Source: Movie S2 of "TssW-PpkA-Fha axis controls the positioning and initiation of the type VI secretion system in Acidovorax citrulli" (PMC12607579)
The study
The T6SS is a contractile, spear-like machine that bacteria fire into neighbouring cells. The authors delete or express genes of the T6SS cluster of strain AAC00-1, including tssW and the kinase gene ppkA, and test what they do to the machine.

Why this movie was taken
To compare ΔtssW cells carrying different plasmids. Rows, top to bottom, as labelled: ΔtssW-p (presumably empty plasmid), then ΔtssW expressing full-length PpkA, only its kinase domain (PpkA Kinase), or PpkA without its transmembrane domain (PpkA ΔTMD). All cells carry chromosomal sfGFP_TssL (green, T6SS membrane complex) and TssB_mCherry2 (red, T6SS sheath). Columns appear to be: green and red merged, phase contrast with green, green alone, red alone. Live cells on agarose pads, probably wide-field microscopy; one frame every 10 s, clock 0 to 300 s. No scale bar is visible; panels may be 33 µm wide, but this is unsure.

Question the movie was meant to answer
In cells lacking tssW, does expressing each form of PpkA change the number, position or behaviour of the TssL and TssB signals?

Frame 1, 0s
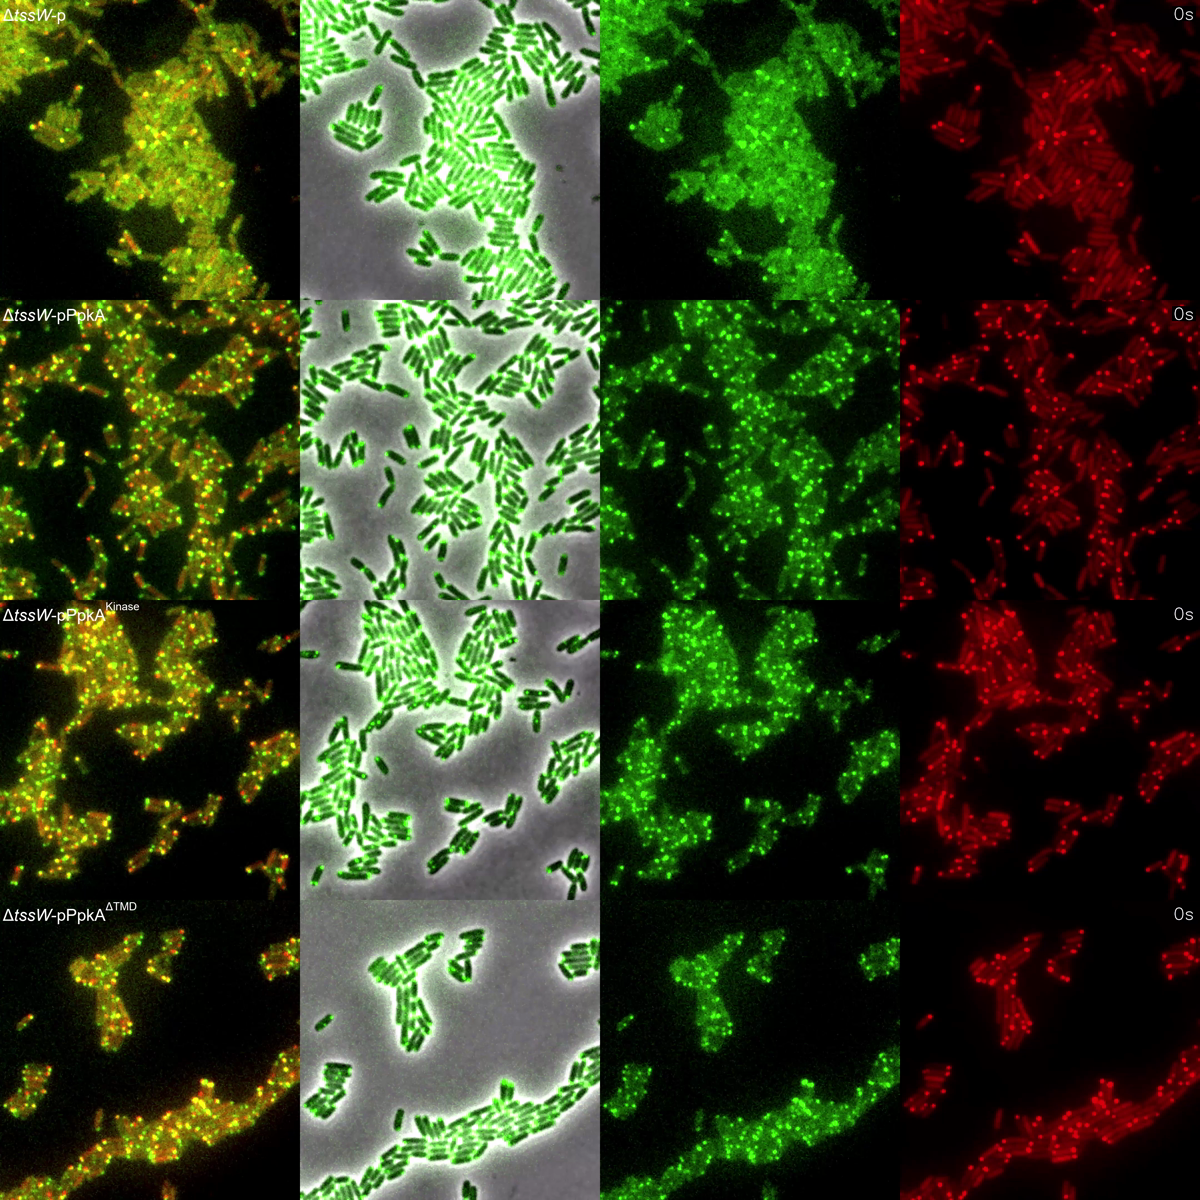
The T6SS of *A. citrulli* is built at the cell envelope. In well-studied systems, TssL helps form the membrane complex that anchors a baseplate, and TssB and TssC then polymerise a cytoplasmic sheath around an Hcp tube. The sheath contracts to drive the tube outward, and ClpV recycles its subunits. PpkA is a kinase; in *Pseudomonas* its relative promotes assembly by phosphorylating Fha, and in *Agrobacterium* PpkA also phosphorylates TssL itself (PMC3953482). Here the test is whether PpkA, its kinase domain alone, or PpkA lacking its membrane anchor can change assembly when TssW is missing.

At the start, ΔtssW cells with the plasmid control keep most sfGFP-TssL dispersed, with only scattered foci. Cells expressing any PpkA form concentrate TssL into roughly three to four times as many clear foci for the same cell area, often near poles or edges, and carry about twice as many compact TssB foci. The kinase domain may therefore be enough and PpkA's own anchor unnecessary, although these cells probably retain chromosomal *ppkA*, and crowding or expression could contribute. Most TssB structures are spots, which could be short, contracted or stalled sheaths or aggregates. One control cell is instead filled with bright TssB from end to end, as expected for a large cytoplasmic pool.

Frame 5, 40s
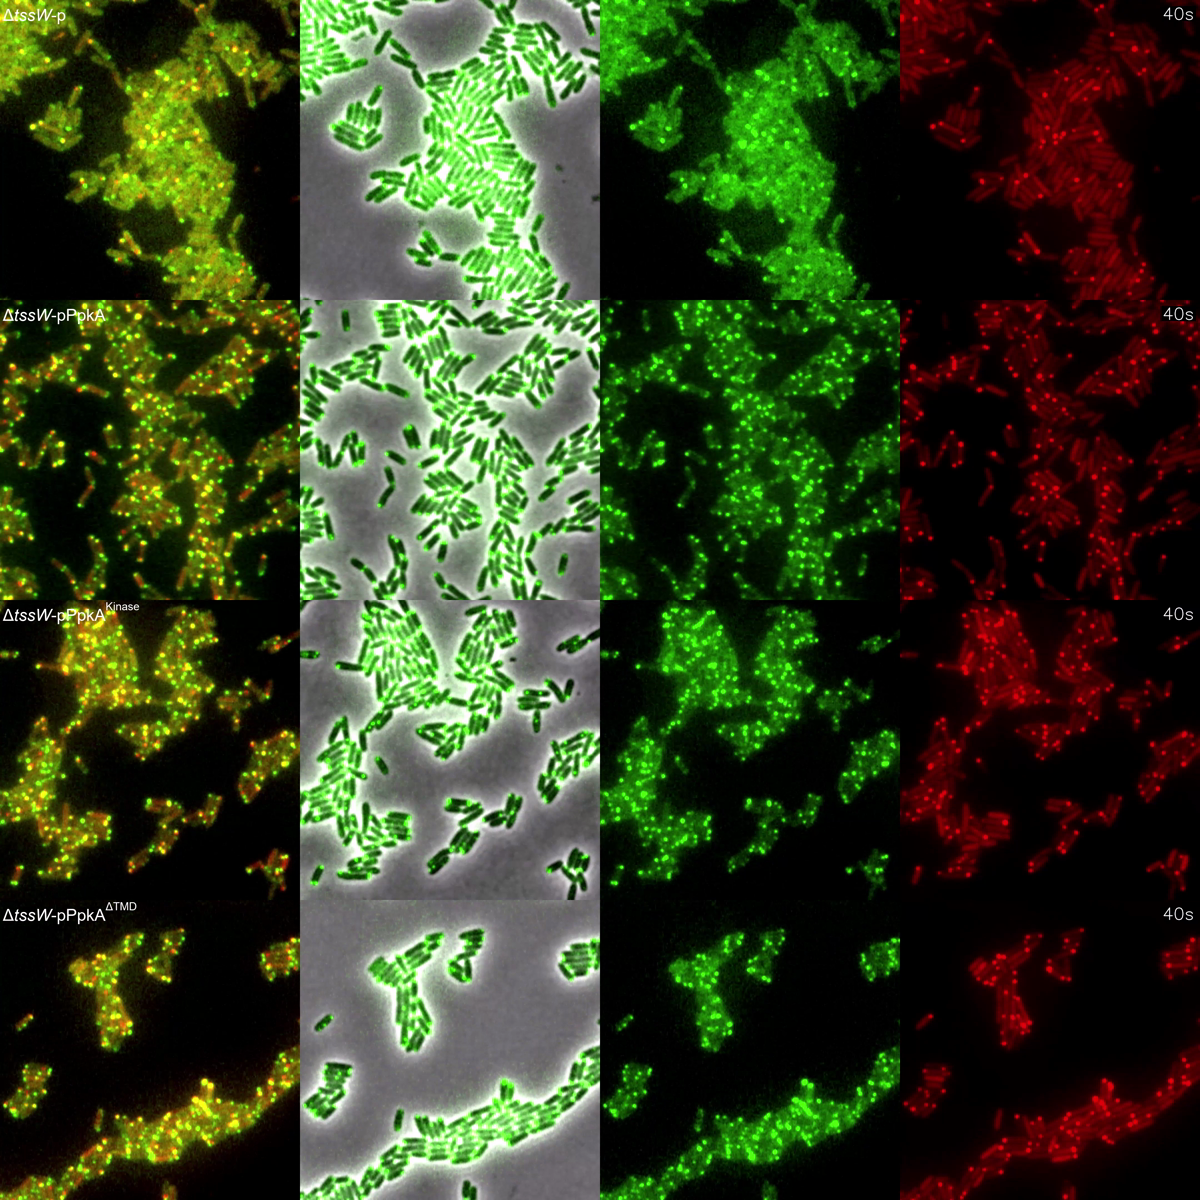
The PpkA-expressing cells keep their membrane complexes in place while TssB moves between the cytoplasm and foci. Over these 40 s only about one in twenty TssL foci is lost with full-length PpkA or the kinase domain, and somewhat more with PpkA ΔTMD, so they behave like anchored assemblies. About one in five TssB foci disappears in each of the three populations, and similar numbers appear elsewhere.

One isolated cell with full-length PpkA shows this directly. Its TssB is diffuse until 20 s, then gathers into a polar focus by 30 s while the rest of the cell dims by about a third. The cell's total signal stays the same, so the focus is built from its own pool. Another isolated cell holds TssB at one pole, while its bright TssL focus sits at the other without TssB.

The plasmid control does this too: in one small group, a cell with diffuse TssB draws it into a bright focus at about 30 s. In *Vibrio cholerae*, a sheath takes 20–30 s to assemble and contracts within 5 ms (PMC4632598), so 10 s sampling could miss extension steps and certainly misses contraction.

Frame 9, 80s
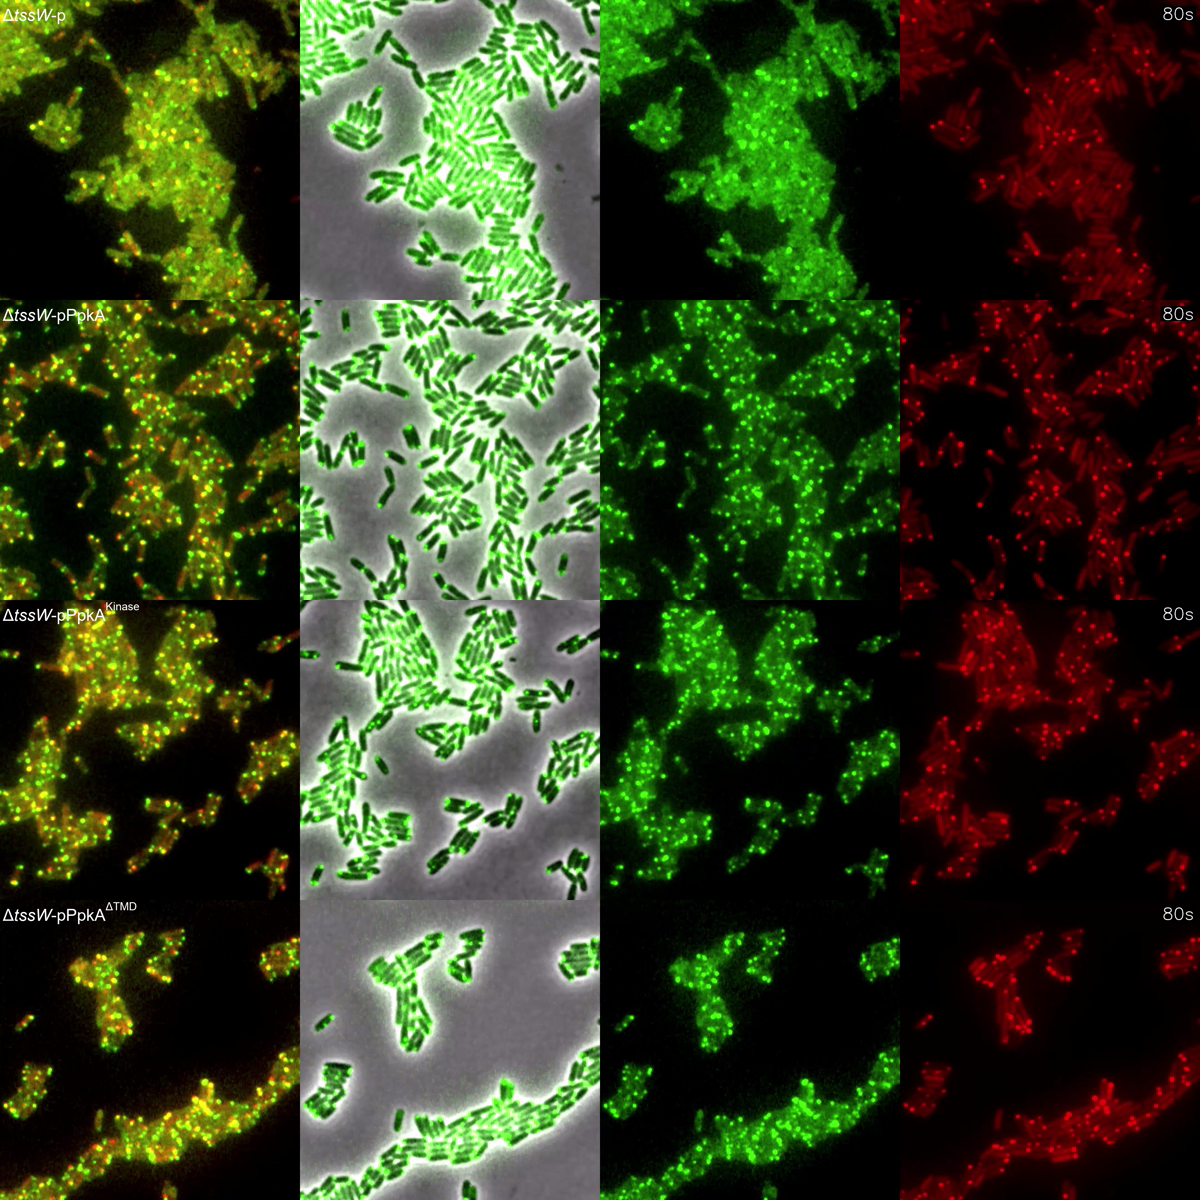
TssB leaves one site and is rebuilt at another while the TssL complexes stay put, which fits envelope platforms that outlast the sheaths attached to them. The clearest case is an isolated cell with full-length PpkA. Its TssB focus fades from one pole by 60 s, leaving the cytoplasm briefly richer in TssB; by 70 s a brighter focus has formed at the opposite pole, where TssL had been waiting since the start, and the rest of the cell dims. ClpV-driven recycling of old sheath into new is the likely route, though ClpV is not labelled. Reassembly takes about 10–20 s, and no line-like sheath is caught on the way.

The other isolated PpkA cell keeps the polar focus it built at 30 s. In the small control group, one short cell's TssB spot leaves the pole where its TssL focus remains and turns up elsewhere in the cell, as a detached sheath or a new structure might. Control cells can therefore still assemble and rearrange TssB without TssW or added PpkA. The control cell filled with TssB looks the same as at the start. Over 40 s in the PpkA populations, new TssB foci nearly balance lost ones, so turnover continues beyond any bleaching.

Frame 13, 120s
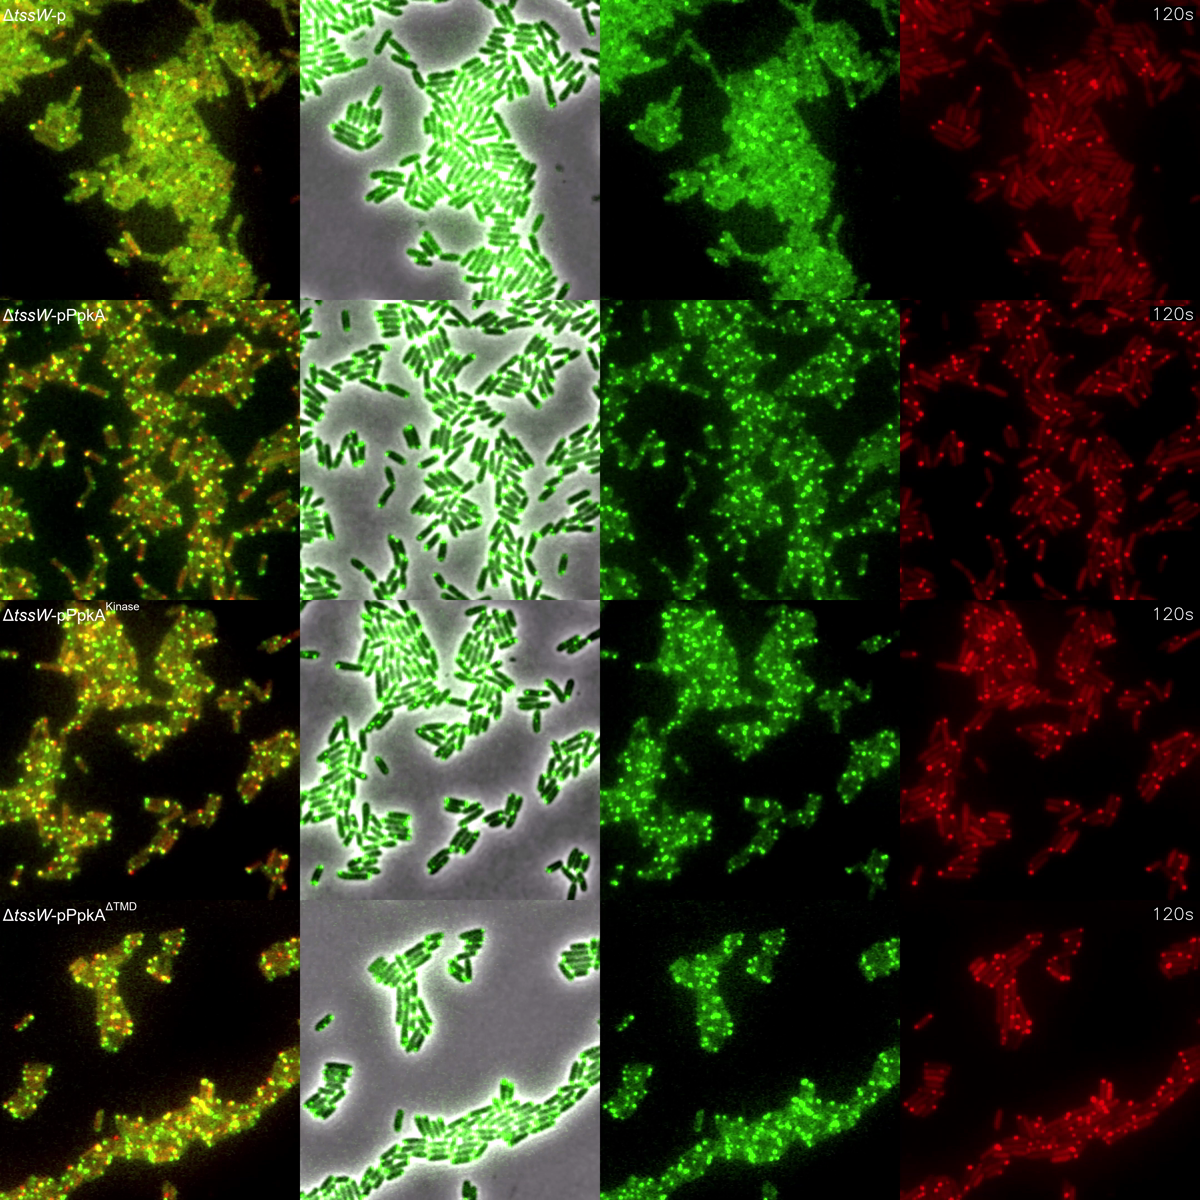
TssB foci hold much of a cell's sheath protein for tens of seconds without becoming long sheaths. Both isolated cells with full-length PpkA keep a bright polar TssB focus through these 40 s, with little TssB left in the rest of the cell, and neither focus lengthens. Each probably holds a compact structure: a short or stalled sheath, a contracted one awaiting recycling, or repeated assembly too fast to separate at 10 s intervals. A third PpkA cell goes the other way: its focus shrinks as its cytoplasm fills with TssB, as expected if subunits are being released.

In the control, a cell that gathered its TssB earlier now carries a cluster of bright spots that shift relative to one another, while the TssL foci beside them hardly move. Some TssB structures may therefore be loose from their platforms. The control cell filled with TssB shows an even signal as wide and as long as the cell, which is what a cytoplasmic pool would give; it is not evidence for an extended sheath.

TssL foci largely hold their sites in all three PpkA-expressing populations and stay far more prominent than in the control.

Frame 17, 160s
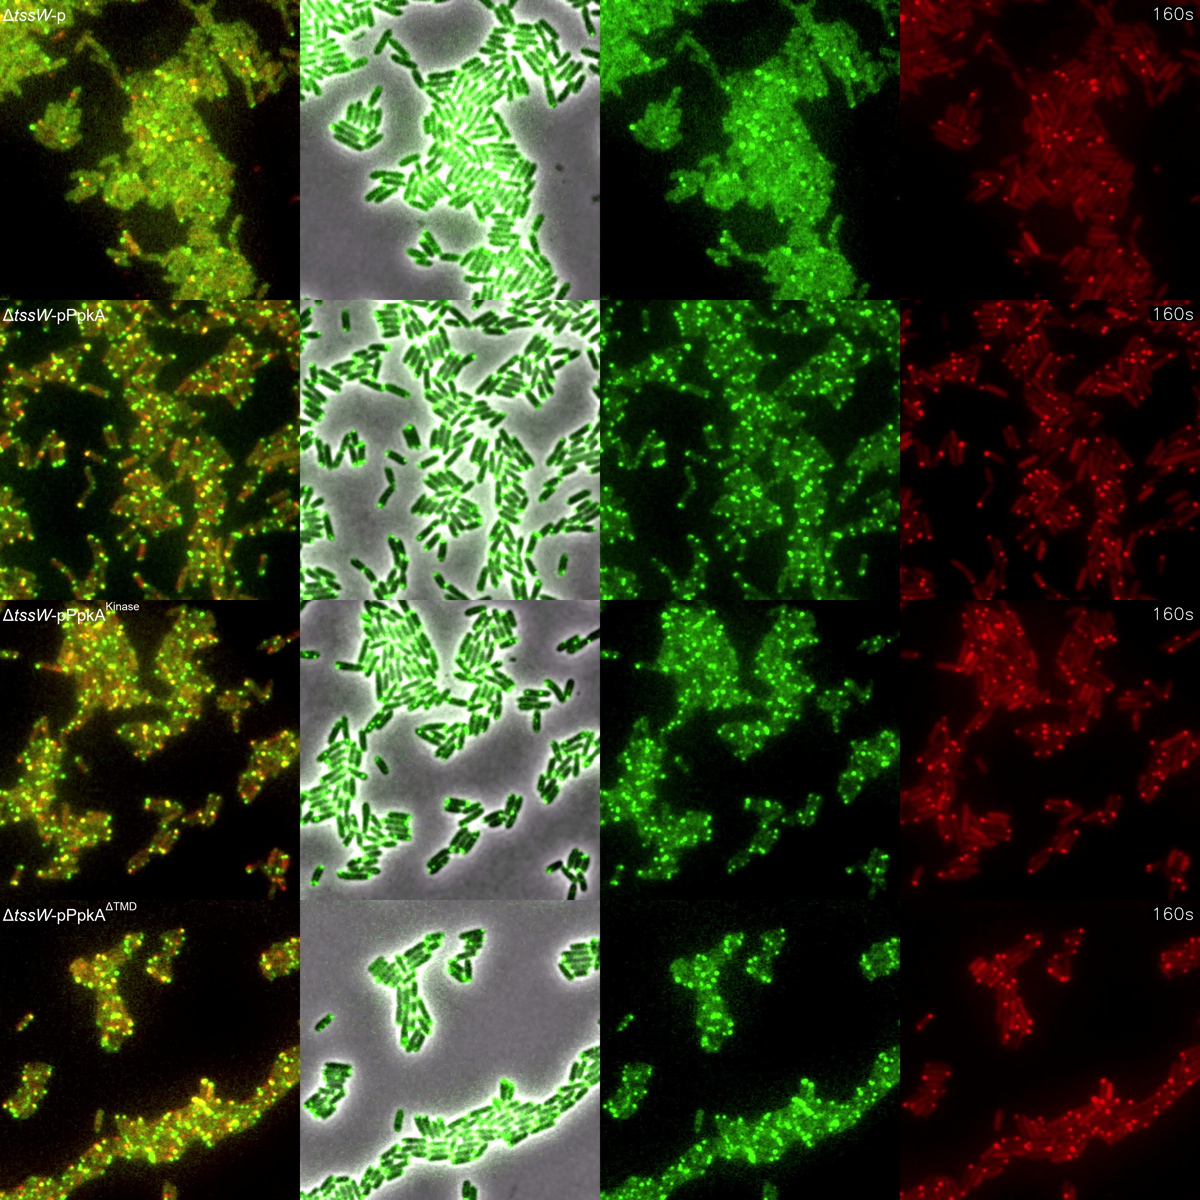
The T6SS population is near a steady state, yet single cells are already returning TssB to the cytoplasm. One isolated cell with full-length PpkA keeps a bright polar focus; in the other, first to gather its TssB, the focus dims while the rest of the cell slowly brightens. Bleaching would dim both, so this is gradual disassembly. The focus has lasted about 130 s. Cycle times vary between species: about two minutes for a full cycle in *Pseudomonas putida* (PMC7896307), and under that in *V. cholerae*. Such a lifetime is slow rather than proof of a stalled machine.

The third PpkA cell has completely lost its focus by about 140 s and now has evenly bright TssB. In the control group, a spot at the end of the TssB-filled cell fades by 150 s, and the short cell beside it has no TssB spot from 150 s, though its TssL focus remains. Platforms thus persist with no visible sheath.

TssL foci keep their positions with all three PpkA forms, and the control still has far fewer. No cells visibly round up or lyse; even if some fire, sister cells should carry matching immunity proteins.

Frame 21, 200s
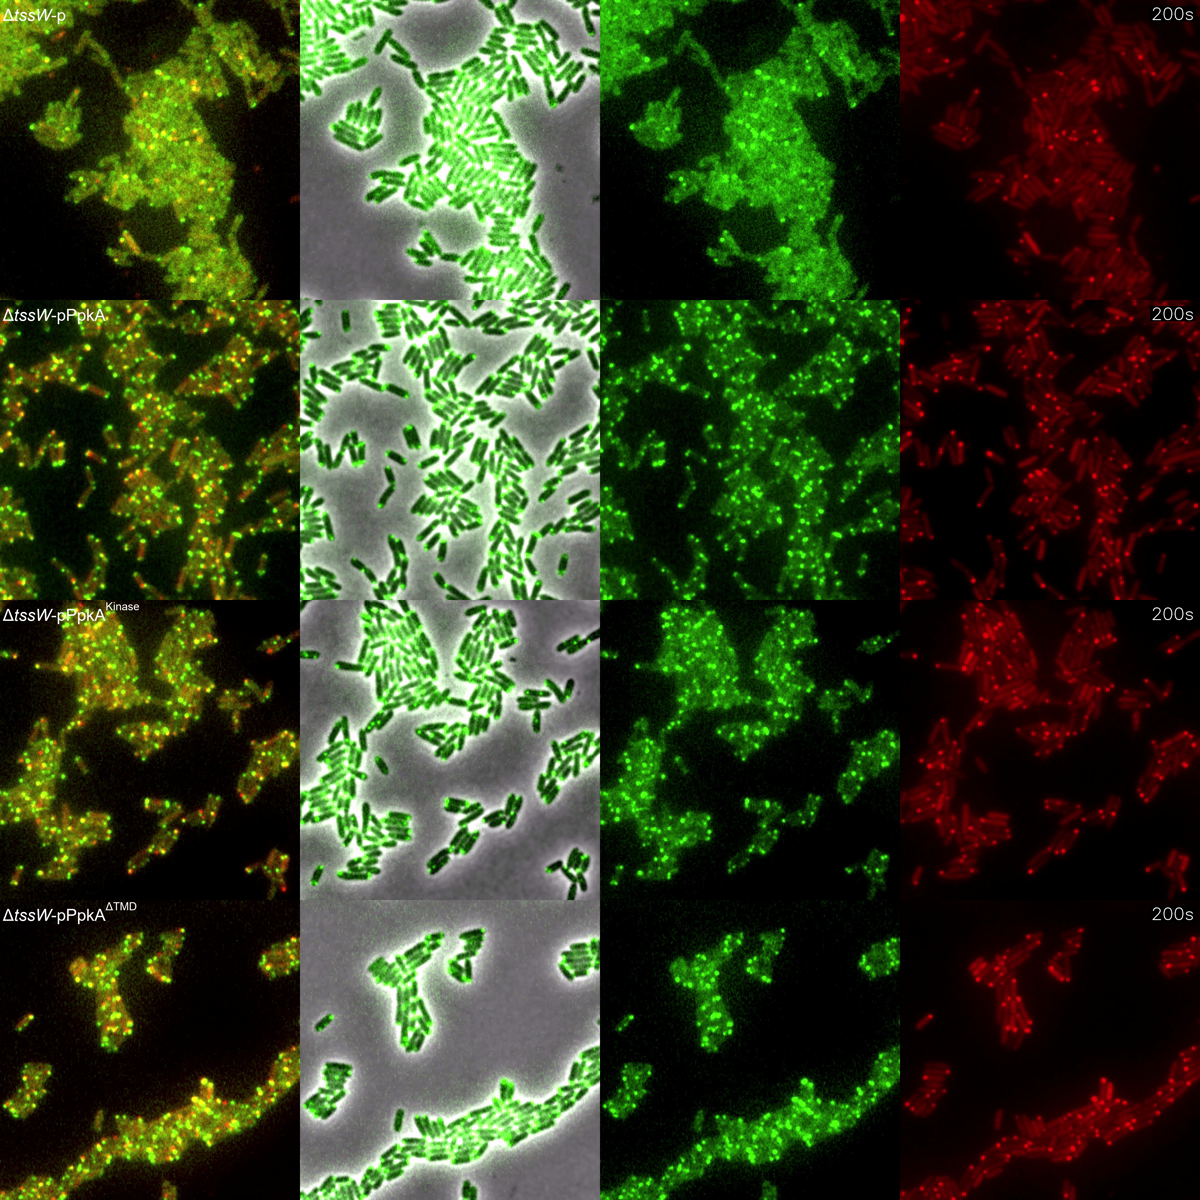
TssB is being released from some sites and returns to others, so the apparent calm of the whole field hides a slow exchange. In the first isolated PpkA cell, the polar focus has nearly faded by 200 s, and in the other isolated cell the focus also weakens while the cytoplasm refills. Both keep their TssL foci. Loss of a sheath therefore does not require loss of the membrane complex, at least on this time scale.

In the control, the short cell that had lost its TssB spot regains one by 190 s beside the same TssL focus. This is reassembly at a platform that had stood without visible sheath for about 40 s, and it happens without TssW or added PpkA. The nearby cell with several TssB spots begins to lose them, and its spots are dimmer by 200 s. The TssB-filled control cell is unchanged.

The short lines seen in crowded PpkA groups are mostly whole narrow cells with diffuse TssB, and elongated TssB signals do not become more common, so sheath extension is not shown. TssL foci hold their sites with all three PpkA forms and stay sparse in the control.

